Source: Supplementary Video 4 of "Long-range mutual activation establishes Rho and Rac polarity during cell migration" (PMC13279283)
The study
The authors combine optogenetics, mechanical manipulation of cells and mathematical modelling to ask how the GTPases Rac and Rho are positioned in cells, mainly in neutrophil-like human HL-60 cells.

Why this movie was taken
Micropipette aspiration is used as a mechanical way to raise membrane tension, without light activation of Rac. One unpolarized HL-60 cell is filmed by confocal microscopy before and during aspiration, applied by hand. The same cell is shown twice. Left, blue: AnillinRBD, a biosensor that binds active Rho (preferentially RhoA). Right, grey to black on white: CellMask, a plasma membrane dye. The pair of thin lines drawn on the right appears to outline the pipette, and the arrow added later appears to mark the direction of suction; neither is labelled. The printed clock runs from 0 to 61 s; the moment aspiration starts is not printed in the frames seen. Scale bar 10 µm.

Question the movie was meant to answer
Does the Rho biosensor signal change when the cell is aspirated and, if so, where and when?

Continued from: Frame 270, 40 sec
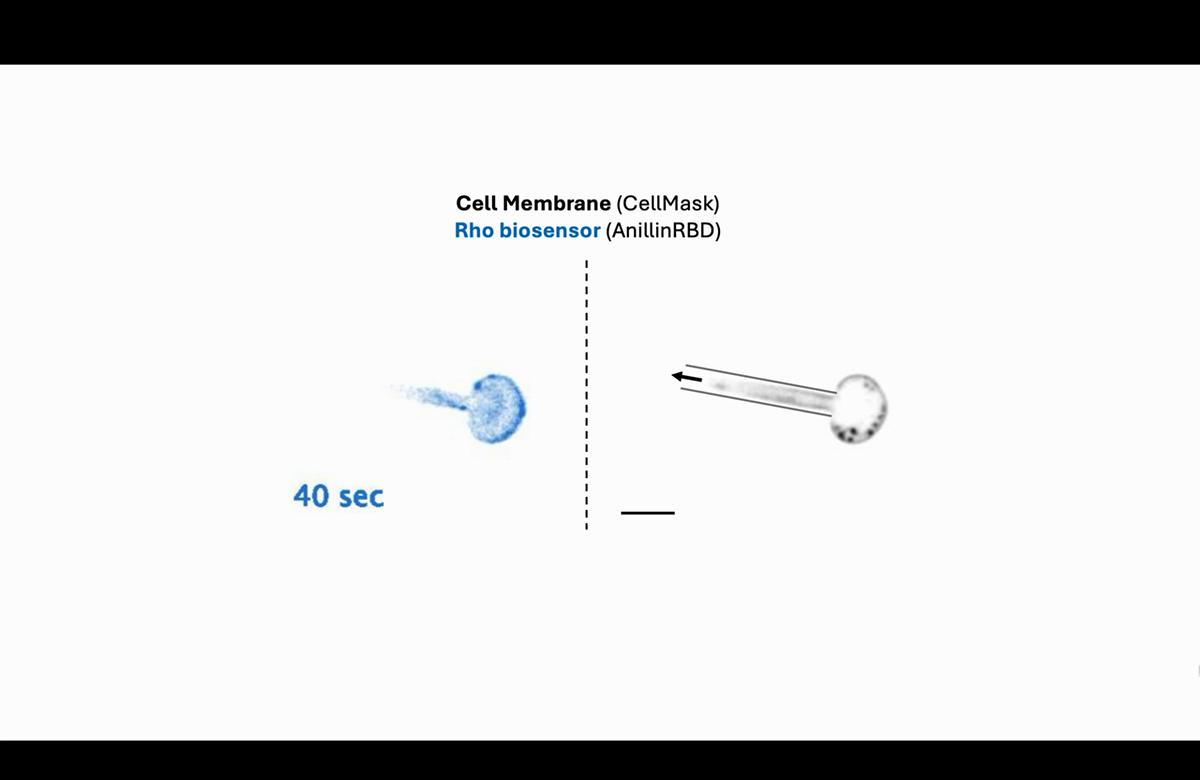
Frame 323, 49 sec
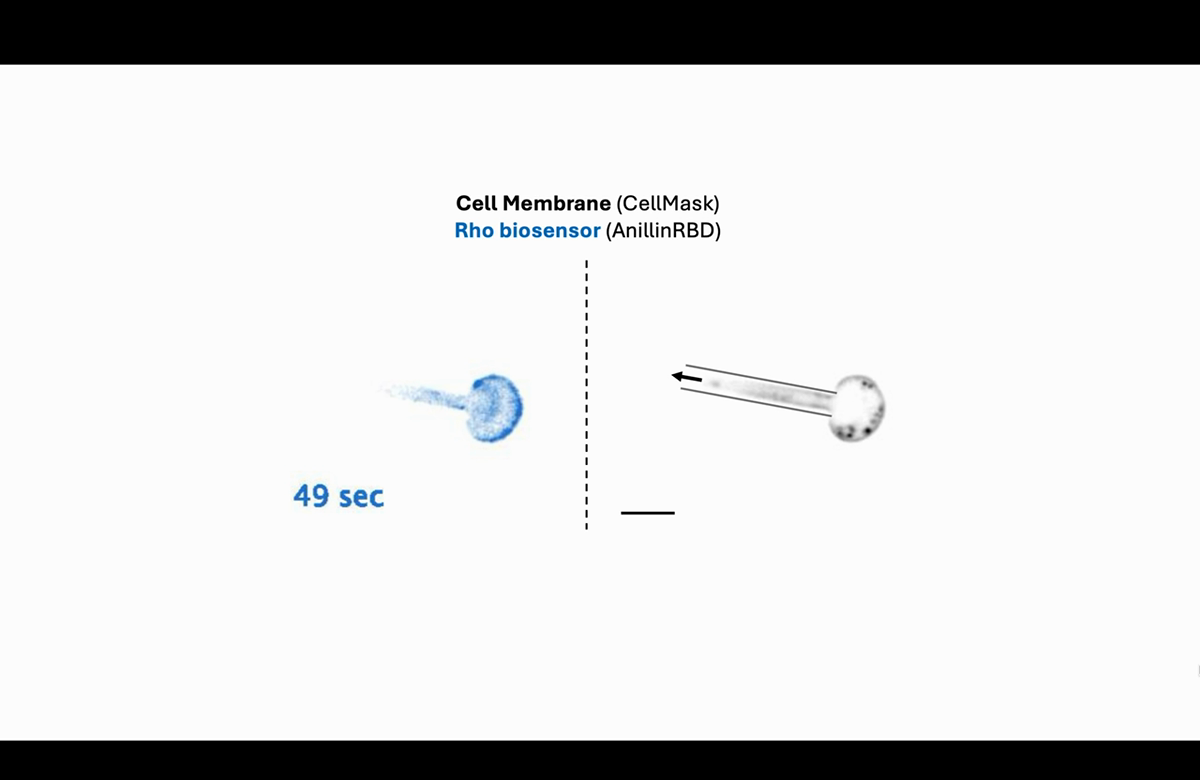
Rho activity is joining into a more continuous band around the body cortex. By 47 to 49 s AnillinRBD lines much of the far edge, while the shoulder patch beside the mouth has strengthened and a weaker line runs from it along the flank toward that edge. The interior keeps the same average level; a paler zone lies just inside the far band and a denser zone nearer the mouth. This gives no sign of a general loss of cytosolic sensor, and the zones could reflect organelles or the nucleus. The proximal tongue fades by roughly a quarter, faster than its CellMask, so the neck enrichment was less durable than the body response. CellMask along the far rim remains a row of separate spots, and is faint where the shoulder and flank gain sensor, so folded membrane poorly explains the whole band.

The cell still yields slowly: the membrane spot in the tongue advances a little over 1 µm, the body's cross-section falls about 5%, and its far edge moves about 0.5 µm toward the pipette. Rho's distribution is thus changing well after the rapid deformation, which favours ongoing signalling. Continued stretch, sustained tension or Rho's own positive feedback could maintain it; these frames cannot separate them.

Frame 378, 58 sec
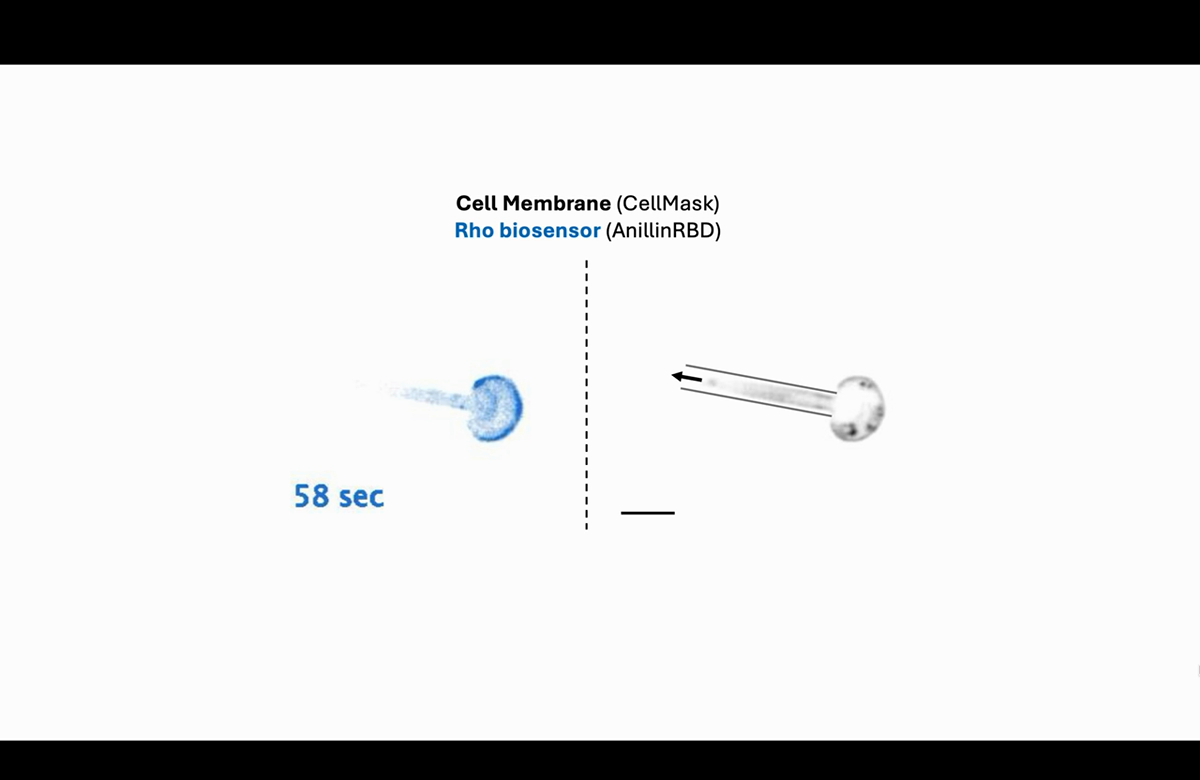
The cell maintains a Rho-active cortex opposite the pull, now over 30 s after that build-up began, and extends it along the flank. By 55 to 58 s AnillinRBD runs from the shoulder patch around the far edge toward the other side, so most of the body's rim is enriched. The tongue and the shoulder rich in CellMask spots remain the main exceptions. The interior holds its level, so the contrast comes from the rim. Over the same seconds several CellMask spots along the body rim become fainter while the Rho band does not, which further weakens folded membrane as its main source. The tongue's sensor signal falls by about a third, more than its CellMask does; bleaching or focus may contribute, but neither readily explains a rim that holds or gains strength.

Suction still has a slight advantage: the membrane spot in the tongue moves about 0.7 µm deeper and the body's cross-section shrinks a few percent. Sustained Rho activity has therefore not pulled the tongue back, and any added contraction at most slows the yielding. For this one cell, the durable response lies in the body cortex, mostly far from the pull. This is consistent with long-range tension transmission, although tension itself is not measured.

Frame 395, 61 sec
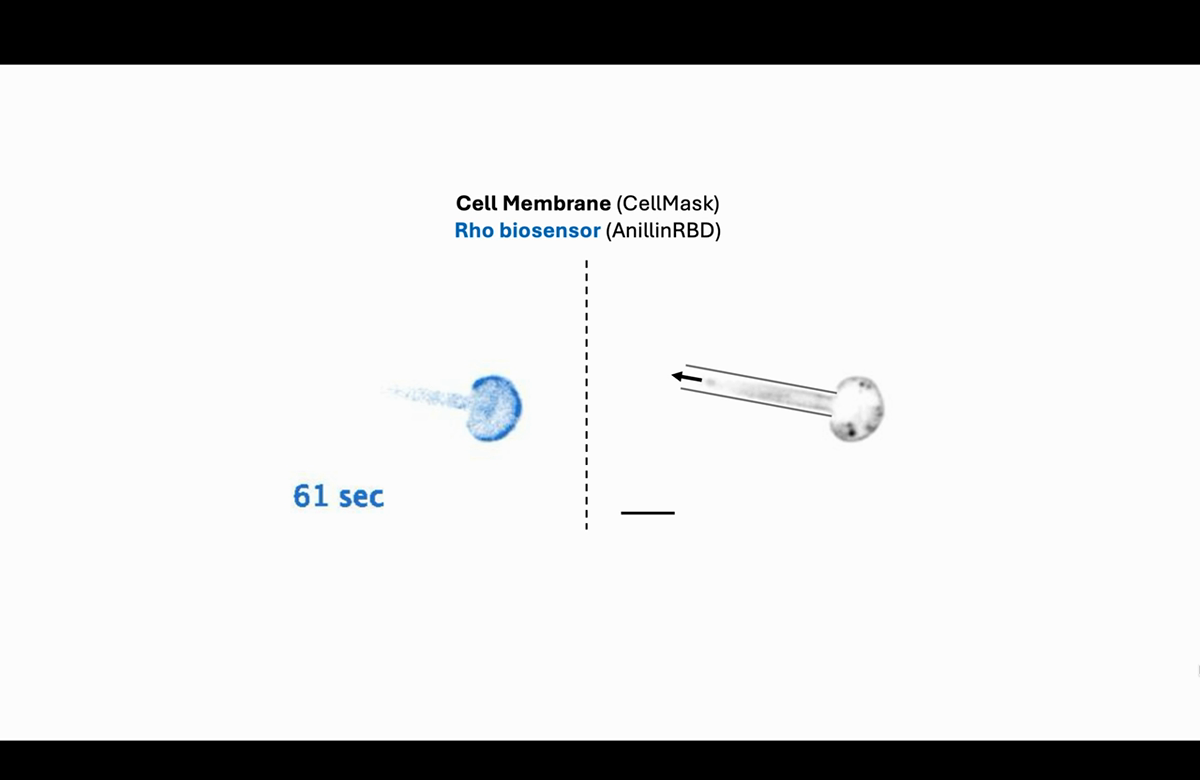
The cell ends the movie close to a steady state: its Rho-active cortex persists opposite the pull, and over these 3 s its shape barely changes, with the tongue's membrane spot creeping only a fraction of a micrometre. AnillinRBD still lines the far edge and the shoulder and flank on one side as a nearly continuous band. The tongue stays weak.

For this cell, the movie's answer is that Rho sensor recruitment does change. It follows the first deformation by about 10 s, builds from about 23 s at the cortex opposite the pipette, and from about 35 s also at one shoulder of the mouth. That lag and location argue against passive transport into the tongue. They fit tension engaging Rho through the membrane and cortex, with sustained suction or feedback probably maintaining it. In other cells tension has mostly been found to cross the cell in under a second (PMC12657936), so if tension is the trigger, the delay probably lies in signalling or in the gradual exhaustion of membrane reserves. Neither tension, Rac nor myosin is imaged, and suction is not released here, so the movie cannot show whether the response needs continued pull.

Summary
The cell's surface is a membrane coupled to an actomyosin cortex, where active RhoA is known to drive contraction. At rest (0–11 s) this round HL-60 cell has mostly diffuse AnillinRBD and a few scattered edge patches, so Rho shows no dominant pole. Suction draws a membrane-bound tongue into the pipette at about 11–12 s; it reaches about 25 µm by 15 s and 30 µm by 18 s, slowing as it goes. The cell probably supplies much of this surface from folds. A focus change then hides the tongue's tip.

AnillinRBD appears along the neck at 18 s. From about 23 s it builds opposite the pull, from about 35 s also at one shoulder beside the mouth, and by 55–58 s a nearly continuous band joins the two and lasts to 61 s, while the proximal tongue fades after about 40 s. The body keeps emptying slowly into the pipette: a membrane spot in the tongue creeps about 6 µm deeper between 22 and 61 s and the body's cross-section shrinks by roughly 15–20%. Rho therefore reorganises during slow yielding, after the rapid deformation. Tension acting through membrane and cortex probably triggers this, with sustained stretch or Rho feedback maintaining it.

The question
Yes: the Rho biosensor redistributes after aspiration. Comparing 0 and 13 s with 40 and 61 s shows scattered patches giving way to a band along the body cortex. It is strongest opposite the pipette and extends around one flank to a shoulder of the mouth; the other shoulder and, by the end, the tongue lack it. The apparent far-edge rise at 18 s came with a brighter interior and is probably mostly refocusing. The clear far-side build-up starts near 23 s, about 10 s after the tongue appears, with the interior level. The sensor pattern does not follow CellMask density around the rim, so it is not simply extra membrane.

The movie answers where clearly for this cell, and when to within a few seconds. It does not establish cause: it shows one cell, with hand-applied suction, no tension readout, no unaspirated control and no release. Slow shrinkage of the body could still affect edge brightness. In the study's osmotic-shock movie, edge enrichment stayed flat or fell slightly before water was added and then rose in all eight cells, which supports stretch rather than time alone as the trigger. In stretched neutrophil-like cells, higher membrane tension also activates mTORC2 (PMC4900667), a possible link not tested here.

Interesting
First, the far band fills in around two patches, one on the side that already carried a Rho patch at 0 and 13 s. Such patches could seed the response, or the match could be chance; confidence is low to moderate. The shoulder site, in contrast, arises later with no lasting patch seen there beforehand. Aspirating many cells at different angles to their patches would separate these possibilities.

Second, sensor enrichment at the neck and proximal tongue (18–40 s) fades while the body band persists. It lay along a wall where CellMask was also denser, but later fell more than the dye did. The tongue may lack an attached cortex, as in blebs, and so fail to sustain Rho. Confidence is moderate for the difference and low for the cause. Imaging F-actin, ezrin and an inert cytosolic reference in z-stacks would test it.

Third, dense CellMask spots gather by 31–40 s at the shoulder that stays poor in Rho, and remain at 61 s. They could be unspent folds or endocytosed membrane; slack membrane there might even keep Rho low. Confidence is low. Quenching extracellular dye, or blocking endocytosis, would distinguish the sources.

